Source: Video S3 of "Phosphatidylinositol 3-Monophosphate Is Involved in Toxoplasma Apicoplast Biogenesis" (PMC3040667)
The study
The authors ask where the lipid PI3P is in Toxoplasma tachyzoites and what it does there. They use a GFP probe with two PI3P-binding FYVE domains, fused to a destabilization domain (ddFYVE). The drug Shield-1 stabilizes the probe, so its level rises; at high levels it may compete with the parasite's own PI3P-binding proteins.

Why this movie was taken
To follow the probe and the apicoplast (a plastid-like organelle) in living parasites dividing inside host cells with Shield-1. Green is ddFYVE; red is FNR-RFP, a marker of the apicoplast stroma. Only these two channels are shown, overlaid in one panel. The caption says the acquisition is that of Video S1, but colours and clock match Video S2, so this is probably a misprint. Parasites grew 18 h without Shield-1; filming began 2 h after adding 1 µM. One image every 10 min; printed clock 120 to 410 min after Shield-1. The vacuole of interest, with four parasites, starts in the upper right corner. 100x objective, widefield; no scale bar.

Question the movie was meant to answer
How do the green and red signals change in place, shape and number over time, and relative to each other?

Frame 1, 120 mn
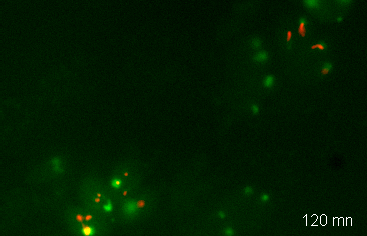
Toxoplasma tachyzoites multiply inside a vacuole in the host cell by endodyogeny, in which two daughters form within each mother. Each parasite normally has one apicoplast, a four-membraned plastid of algal origin that makes essential metabolites and imports nuclear-encoded proteins such as FNR. In other work, the plastid elongates, associates with the duplicated centrosomes, then splits so that each daughter inherits one (PMC10653800). ddFYVE binds PI3P, and as Shield-1 stabilizes it, it may shield the lipid from the parasite's own effectors. The movie thus tests whether apicoplast shape and inheritance survive probe build-up.

At 2 h, the four parasites of the vacuole of interest each have one FNR-RFP-labelled apicoplast. Two are rod-like, one is bent and one compact, so some are probably elongating before division, though tilt could shorten the compact one. Modest ddFYVE signal sits beside or partly over most of them, consistent with PI3P on or near the plastid.

The parasites in the opposite corner look different: ddFYVE is brighter, with a cytosolic haze, and FNR-RFP lies in several small dots. In some of them, two dots lie apart from a bright ddFYVE body that may carry stroma too, so their plastids may already have split for division, or be disturbed. Other vacuoles show ddFYVE without FNR-RFP; because FNR-RFP was added to the ddFYVE clone by transfection, their parasites probably never received the marker.

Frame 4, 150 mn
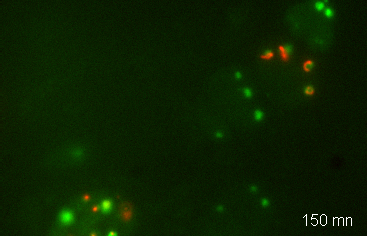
The four parasites of the vacuole of interest each keep a single apicoplast over these 30 minutes: the plastids bend, curl and reopen, but none splits. One goes from a rod to a small ring and back to a bent rod. The bent one becomes compact and then opens into a C, and the compact one turns rod-like and then ring-like. Reversal within 10 minutes does not argue against division: in other work, elongating plastids switch between linear, U-shaped and branched forms, driven by actin and myosin F, whereas interphase and post-fission plastids hold their shape (PMC10653800). These plastids are therefore probably in the elongation phase. Some changes may only be a curved plastid turning with its parasite, since a ring or cup seen edge-on looks like a rod.

ddFYVE stays beside each plastid and now lies inside the C and the ring, so the plastid seems to curve around a PI3P-rich compartment. Widefield overlap cannot show whether this is the plastid's own membrane or neighbouring vesicles. The ddFYVE patches brighten by about a third to a half while the distant background hardly changes, probably because Shield-1 is stabilizing the probe.

In the opposite corner, FNR-RFP remains in scattered dots and a diffuse patch, but drift and defocus prevent following individual plastids.

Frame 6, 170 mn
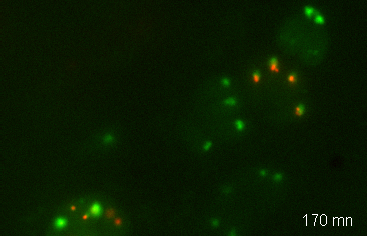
The four plastids in the vacuole of interest become more compact over these 20 minutes, and none has clearly divided. The two rods shorten into stubby bodies, one with a small side lobe. The C opens into an L and then appears as a single dot, and the ring becomes a small two-lobed body. Parasites sharing a vacuole usually cycle in near synchrony, so a coordinated contraction is possible. However, a tilt of the whole vacuole could shorten all four in projection, and the earlier shape reversals call for caution. The lobes still touch, so they are not evidence of fission.

ddFYVE stays attached to each plastid. In three parasites it forms a patch toward the vacuole's edge, with FNR-RFP on the inner side, while in the fourth the two largely overlap. This offset suggests that the probe marks a membrane domain or vesicle cluster against the plastid rather than coating it evenly. The probe shows no clear rise here.

In the opposite corner, FNR-RFP remains in separate dots; the diffuse patch now looks like two spots, perhaps only through a focus change.

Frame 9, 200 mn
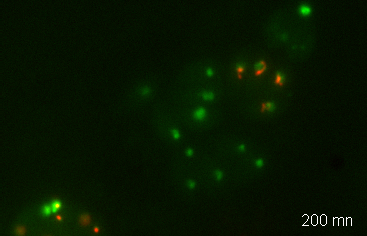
The four plastids in the vacuole of interest lengthen and send out thin processes, so the compaction I described at 170 min was only a passing shape or orientation. One parasite's plastid goes from a lobed body through a zigzag to a long hook curling around its ddFYVE patch. Another extends a thin tail that becomes a forked body, a third ends in a small bead barely joined to the main body, and the fourth stays stubby until 200 min, when its base forks. Because several change together and the reach grows over successive frames, elongation before division is possible, but flexible stromal tubules would look similar. The bead is not yet evidence of fission.

The processes mostly point away from ddFYVE toward the vacuole's interior, supporting a PI3P domain on one side of the plastid.

In the opposite corner, one FNR-RFP spot now repeatedly overlaps a bright ddFYVE body. It may be plastid stroma surrounded by PI3P membranes, or simply superposition in widefield.

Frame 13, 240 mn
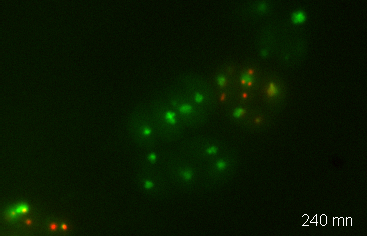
The apicoplasts in the vacuole of interest appear to break up: FNR-RFP passes from continuous, branched bodies to separate spots in three of the four parasites. Defocus hides the start, but at 230 min stroma signal lies apart from the ddFYVE patch in these three, and at 240 min it is still apart. One parasite now has three dots around its ddFYVE patch and a fourth farther inward. The fourth parasite's plastid remains a blurred body overlapping the probe.

Normal inheritance would give two similar plastids, so four unequal dots suggest fragmentation or irregular fission, possibly because ddFYVE occupies PI3P needed for plastid upkeep. Thin or out-of-focus stromal bridges could still join some dots, and no daughter parasites are visible to show division. ddFYVE does not follow every piece: the inward spots largely lack it, so PI3P seems to stay with one part.

In the opposite corner, the diffuse patch sharpens into a dot, confirming that it was defocus. FNR-RFP spots persist inside the bright ddFYVE bodies, making chance superposition less likely.

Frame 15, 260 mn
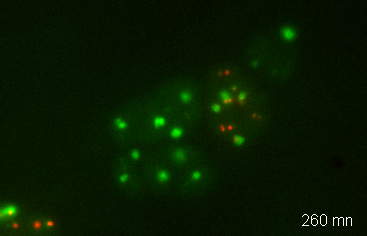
FNR-RFP now lies in about ten small spots among the four parasites of the vacuole of interest, while ddFYVE still forms four patches. The stroma is therefore becoming more divided without matching division of the PI3P-rich compartment. Several spots are paired: one inward spot is replaced by two at 250 min, and another pair sharpens at the vacuole's edge. Pairs could be plastids split for two daughters, so part of what I called fragmentation may be division. The vacuole turned at this step, so the mother of each spot cannot be traced, but in the phase-contrast overlay of the same recording the two inward spots lie within one parasite outline, as expected for two daughters inside one mother.

Each pair lies clear of ddFYVE, yet stroma still touches or overlaps three patches; the fourth has none. This uneven distribution still fits irregular fission, perhaps caused by the probe blocking PI3P. In the parasite whose plastid was blurred, FNR-RFP now lies beside ddFYVE.

Neighbouring parasites' ddFYVE patches brighten together, their peaks by almost half since 240 min while the background barely rises, and the patches in the vacuole of interest brighten too. This is probably Shield-1-driven probe build-up, with focus adding some scatter.

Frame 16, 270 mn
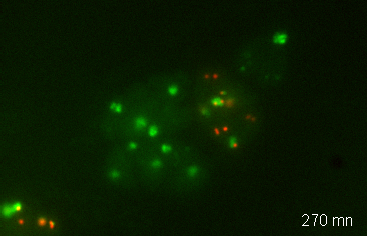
The FNR-RFP pairs outside the ddFYVE patches persist. Three of them, in different parts of the vacuole of interest, keep similar spacing as the vacuole drifts, and the outermost pair becomes more equal in brightness. Such stability favours paired stromal compartments, probably plastid halves, over random fragmentation. In the phase-contrast overlay of the same recording, a pale boundary runs between the two spots of the outermost pair, so daughters seem to be separating there with one plastid each. Thin bridges could still join other spots.

Division looks incomplete or uneven, because other stroma remains with the PI3P-rich compartments. Two spots sit on one patch, and another patch has a spot that moved from one side to the other, perhaps by rotation. The patch I called free of stroma now has a faint FNR-RFP haze, so that reading was probably a focus effect; another patch has faded, perhaps for the same reason.

Neighbouring ddFYVE patches dim or sharpen individually, so focus dominates this 10-minute step, but as a group they stay brighter than at 240 min, consistent with probe build-up. One bright patch resolves into several lobes, suggesting clustered vesicles or folded membrane.

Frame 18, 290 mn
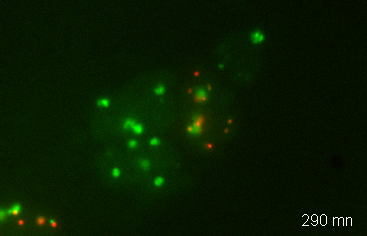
The plastid stroma in the vacuole of interest stays divided while the parasites rearrange around it. At 280 min the three FNR-RFP pairs still hold their places, which supports stable paired compartments. The dim, hazy ddFYVE patch sharpens around a clear stromal spot, so its fading was a focus effect, and two more spots flank the neighbouring patch.

By 290 min the arrangement changes abruptly. One pair persists, turned, while single spots lie near where the other two pairs were. ddFYVE now forms two broad patches, each with several FNR-RFP spots or a short rod. Rotation, stacking partners along the optical axis, is likelier than plastid refusion. In the phase-contrast overlay of the same recording, slender bodies replace the broad mothers, and the larger ddFYVE patch lies where several of them meet. The daughters are therefore probably emerging, and the mothers' PI3P-rich compartments may be gathering at their posterior ends. Tracking spot identity across this step is unsafe.

Neighbouring parasites keep compact ddFYVE bodies without FNR-RFP, two now touching in projection. In the opposite corner, stroma still sits against the bright PI3P-rich bodies.

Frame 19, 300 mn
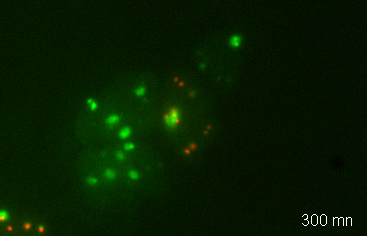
The divided plastid stroma in the vacuole of interest reappears as three FNR-RFP pairs: the two single spots at 290 min have each opened into two close spots, while the third pair persists. This supports rotation having stacked partners along the viewing axis, rather than plastid refusion. Stable pairs spread around the vacuole fit plastids already assigned to daughters.

The PI3P-rich compartments have meanwhile gathered into one large ddFYVE patch carrying at least three stromal spots. The phase-contrast overlay of the same recording shows slender parasites radiating from this mass in a rosette, so it lies at their joined posterior ends, with the pairs out in the parasite bodies. Daughters normally stay attached there to a residual body that holds maternal organelle remnants (PMC6785269), and in Video S1 another FYVE probe also collapses into the residual body at division. The mothers' PI3P membranes are therefore probably being discarded, and the stroma with them would mean incomplete plastid inheritance, although neither residual body nor stroma can be placed exactly in depth. A faint haze nearby carries ddFYVE and is probably defocused.

In neighbouring parasites, the two touching ddFYVE bodies separate again, so their contact was probably superposition.

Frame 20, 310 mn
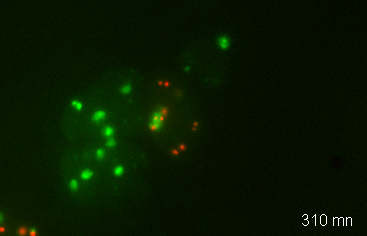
The divided plastid stroma in the vacuole of interest stays stable: all three FNR-RFP pairs persist as the vacuole drifts. The outermost pair turns by about 35 degrees and the side pair by about 20, with little change in spacing, as expected if neighbouring sister parasites roll together. Pairs that neither fuse nor disperse further strengthen the case for plastids assigned to daughters. The defocused haze near one pair persists with a faint FNR-RFP tint, so it could be a fourth pair out of focus, giving one per mother.

The central PI3P-rich mass stretches into a longer patch in which four stromal spots now resolve: two in the middle and one at each end, one end spot projecting beyond ddFYVE. Four spots could mean that each mother left one plastid piece behind while its daughters took the rest. That would be incomplete inheritance, but the count is suggestive only, and overlap in depth remains possible.

Neighbouring ddFYVE bodies mostly brighten, their typical peak by about 40%, while the background does not rise. Focus explains individual differences, but this group change adds to the case for probe build-up.

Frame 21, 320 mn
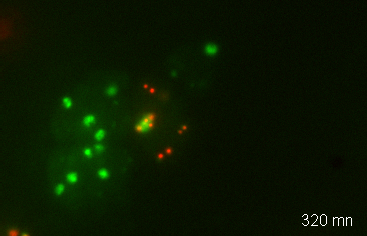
The three FNR-RFP pairs in the vacuole of interest stay split and keep their places around the central PI3P-rich mass. The outermost and side pairs turn noticeably within their own positions, so this is not simply the whole vacuole rotating. The phase-contrast overlay of the same recording shows slender parasites radiating from the central mass, so sister parasites, each with one plastid, are probably rolling together. A weak ddFYVE signal now marks one spot of the side pair, brighter than at the other pair spots, and a fainter one fringes the lowest pair. Daughters may thus be forming new PI3P compartments at their plastids, as new compartments appear in daughters in Video S1. The faint haze keeps its place near one pair, still too blurred to count as a fourth.

The central mass becomes more compact, and its four stromal spots persist. The middle two turn more than the mass as a whole, so it is not one rigid body; it may be a cluster of remnants from several mothers. The end spots now overlap ddFYVE more closely. Persistent stroma here still suggests unequal inheritance.

Neighbouring ddFYVE bodies change shape slightly without further brightening.

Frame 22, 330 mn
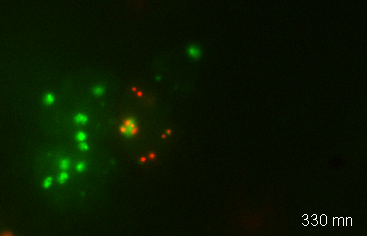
The three FNR-RFP pairs stay split as the vacuole of interest drifts, with only small turns and spacing changes. They neither rejoin nor scatter, so one plastid per sister parasite remains likelier than ongoing fragmentation. The weak ddFYVE signal at one spot of the side pair and the fringe beside the lowest pair both persist, making new PI3P membrane at daughter plastids likelier than a passing focus effect. The haze still does not resolve into a fourth pair.

The central PI3P-rich mass goes from elongated to rounded, and its four stromal spots draw closer together around ddFYVE. Since the spots neither merge nor disappear, this is probably a tilt or regrouping of loosely linked parts. Stroma and PI3P membranes remain together at the posterior junction of the parasites, keeping incomplete inheritance possible but unproven.

Neighbouring vacuoles keep about nine ddFYVE bodies. In one vacuole, four of them start to draw together, their spread shrinking by about a quarter, while slender parasites radiate around them in the phase-contrast overlay. These parasites may be starting the same collapse of PI3P compartments toward a residual body. More bodies show internal lobes, strengthening the case for clustered vesicles or folded membrane.

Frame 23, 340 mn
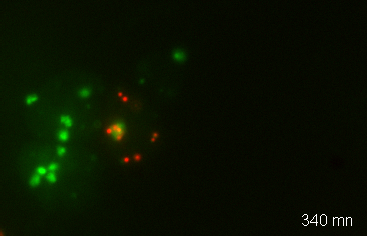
The three FNR-RFP pairs in the vacuole of interest remain split for another 10 minutes, so the plastid pieces still neither rejoin nor scatter. The side pair turns and looks closer together, most simply by rotation in depth; the lowest widens slightly and the outermost barely changes. A faint ddFYVE fringe persists beside one spot of the lowest pair, and weak ddFYVE still marks one spot of the side pair. The haze stays unresolved.

In the central mass, one of the four stromal spots now sits at the edge, mostly clear of ddFYVE, while three still overlap it. This piece is probably loosely attached to the PI3P membranes, or a tilt has exposed a gap in depth. It has not yet separated.

In a neighbouring vacuole, four ddFYVE bodies now touch, their spread having halved in 20 minutes, and in the phase-contrast overlay they lie where slender parasites converge. This repeats the gathering seen in the vacuole of interest and resembles the collapse of another FYVE probe into the residual body in Video S1. It is probably a regular step of division in probe-expressing parasites, not something confined to those carrying FNR-RFP. The bodies still look distinct, so contact does not prove membrane fusion.

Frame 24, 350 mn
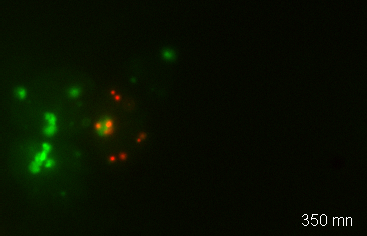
The central PI3P-rich mass turns or rearranges, while the divided plastids around it stay as they were. The stromal spot that stood mostly clear of ddFYVE at 340 min overlaps it again, so a temporary gap in projection is likelier than detachment. Two other spots now appear as one larger bright body, and the fourth is a dim smear. Superposition and defocus explain this more simply than fusion, and stroma and PI3P membranes remain together.

The three FNR-RFP pairs persist with only small spacing changes. In two of them one spot blurs while its partner stays sharp, so the plastids lie at different depths, as expected if sister parasites tilt. The unresolved haze is still too weak to count as a fourth pair.

In the neighbouring vacuoles, ddFYVE bodies continue to gather: another joins the cluster in one vacuole, and two join end to end in the other, again near where slender parasites meet in the phase-contrast overlay. With no further brightening, this is probably the mothers' PI3P compartments collecting at the posterior junction, as in the vacuole of interest. Two bodies in the second vacuole stay apart, so its collapse is less complete. Widefield imaging cannot tell touching bodies from fused ones.

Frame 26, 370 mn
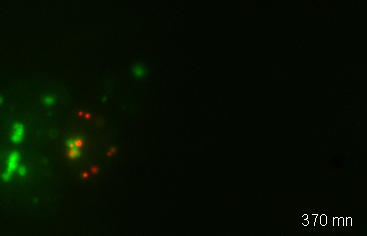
The bright stromal body in the central PI3P-rich mass was probably superposed pieces, as I suspected. At 360 min, FNR-RFP resolves there into at least four spots, perhaps five, with two small ones now distinct between and beside the larger ones. By 370 min only three are clear: a bright one, a small one within ddFYVE and a blurred one at the far end. Because spots appear and disappear within 10 minutes, turning or defocus is likelier than repeated fission and fusion, and the count of four is only a minimum. ddFYVE itself looks lobed, which fits remnants of several mothers or clustered vesicles better than one smooth membrane.

The three outer pairs remain split; the outermost turns most, the side pair less. Two pairs have kept their spacing for over an hour, while the lowest has widened by about 40% since 300 min. In the phase-contrast overlay, the spots of a pair seem to lie in adjacent slender parasites, so their closeness probably reflects sisters lying side by side rather than a tether, and the widening fits sisters moving apart or flattening into view.

The neighbours' ddFYVE bodies stay gathered in two clusters without clear brightening, so their collapse toward the posterior junctions is lasting.

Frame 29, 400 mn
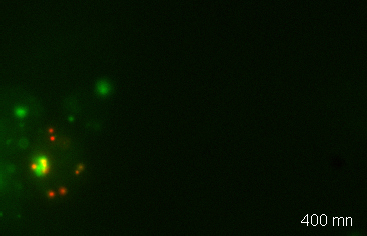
The plastid pieces in the vacuole of interest stay divided for another 30 minutes, and the central PI3P-rich mass again turns or regroups rather than resolving. One FNR-RFP spot sits at its edge, largely clear of ddFYVE at 380 and 390 min, and is still there at 400 min, a more lasting offset than before, but without moving away. On the other side, stroma appears as merged bodies, then as several spots at 390 min, then as a beaded rod. Superposed pieces explain this alternation better than repeated fusion and fission.

The three outer pairs persist; the uppermost swings back and forth while the others barely turn, so their parasites move independently. ddFYVE still marks one spot of the side pair, as since about 320 min, and its partner more weakly, so PI3P membrane probably accompanies these daughter plastids more than the others.

ddFYVE looks brighter at 400 min, but background and image noise rise with it as the brightest neighbours drift out of view, so display rescaling explains this step better than probe build-up.

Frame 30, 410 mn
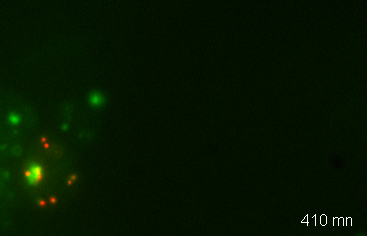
The divided plastid state holds to the end: the three FNR-RFP pairs stay split, and the uppermost turns slightly and narrows, probably by tilting. At the central PI3P-rich mass, the beaded stromal rod now reads as about three adjoining spots along one side, while the edge spot stays opposite. This favours closely packed pieces over one re-formed plastid. The haze has a faint centre but still cannot be counted as a fourth pair.

Over the movie, four single plastids beside four ddFYVE patches became three outer pairs with little probe and a ddFYVE mass holding several stromal pieces. The phase-contrast overlay of the same recording shows slender parasites radiating from this mass, so the pairs are probably daughter plastids and the mass the mothers' PI3P membranes collected in a residual body. FYVE collapse also occurs in Video S1 and in the neighbouring vacuoles here, so it probably belongs to division in probe-expressing parasites. Stroma caught in the mass suggests that part of each plastid failed to be inherited. Probe competition for PI3P could cause this, but without a Shield-1-free comparison it remains a guess, and overlap in depth limits the count of pieces.

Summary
Each Toxoplasma parasite must pass a divided apicoplast to both daughters. At 120 min after Shield-1, each of the four parasites had one FNR-RFP-labelled plastid beside or partly over a ddFYVE patch, consistent with PI3P on or near the organelle. Until about 200 min the plastids bent, curled and extended thin processes without clear fission, as elongating plastids do in other work (PMC10653800). Between 230 and 260 min, partly hidden by defocus, the stroma became about ten spots, while ddFYVE still formed four patches. From 260–270 min, three close FNR-RFP pairs lay apart from most probe. Between 280 and 300 min the ddFYVE patches gathered into one mass carrying several stromal spots, which lasted to 410 min while the pairs neither rejoined nor dispersed. The phase-contrast overlay of the same recording (Video S2) shows slender parasites emerging at this time and radiating from the mass. The pairs are therefore probably daughter plastids, and the mass the mothers' PI3P membranes in a residual body, into which another FYVE probe also collapses in Video S1. Stroma in the mass suggests incomplete inheritance; without a control, probe competition for PI3P remains a possible cause.

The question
FNR-RFP changes from four continuous bodies (120 min) to scattered spots (240 min), then to three outer pairs plus several central spots (300, 340 and 410 min). ddFYVE changes from four patches to one lobed mass, and the neighbouring vacuoles gather theirs similarly between 320 and 350 min. Probe brightness rises: neighbouring patches roughly double in peak intensity from 200 to 260 min at nearly constant background, while the jump at 400 min is display rescaling. The signals start adjacent and later partly separate: the pairs carry little probe, with weak ddFYVE returning to one side pair from about 320 min, whereas the central stroma stays with ddFYVE. Shape and place are fairly clear. Exact counts are not, because of widefield overlap, defocus and a haze that is probably a fourth pair. Whether the central patches fused, and whether Shield-1 caused the stromal loss, cannot be decided here.

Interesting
1. The outer pairs persist from 270 to 410 min; two keep their spacing, and the lowest widens by about 40% after 300 min. The spots of a pair probably sit in sister parasites lying side by side, so no stall or tether is needed. Confidence in the persistence is high, in the sister reading moderate. An IMC and a centrosome marker would test it.

2. Several stromal pieces stay with the discarded PI3P membranes, perhaps one per mother. The collapse of ddFYVE itself looks like a regular part of division in probe-expressing parasites, but stroma in a residual body resembles missegregation, as seen when plastid-centrosome association is disrupted (PMC10653800). Confidence is moderate for the asymmetry, low for the cause. Three-dimensional imaging with an apicoplast membrane marker, with and without Shield-1, would help.

3. Weak ddFYVE appears at some daughter plastids after the collapse. New PI3P compartments may form there, as in Video S1, although the signal is close to what bleed-through or focus could give at most spots. Confidence is low to moderate. Neighbouring vacuoles cannot help, because they probably never received FNR-RFP by transfection; an endogenous stromal marker in every parasite would allow the comparison.

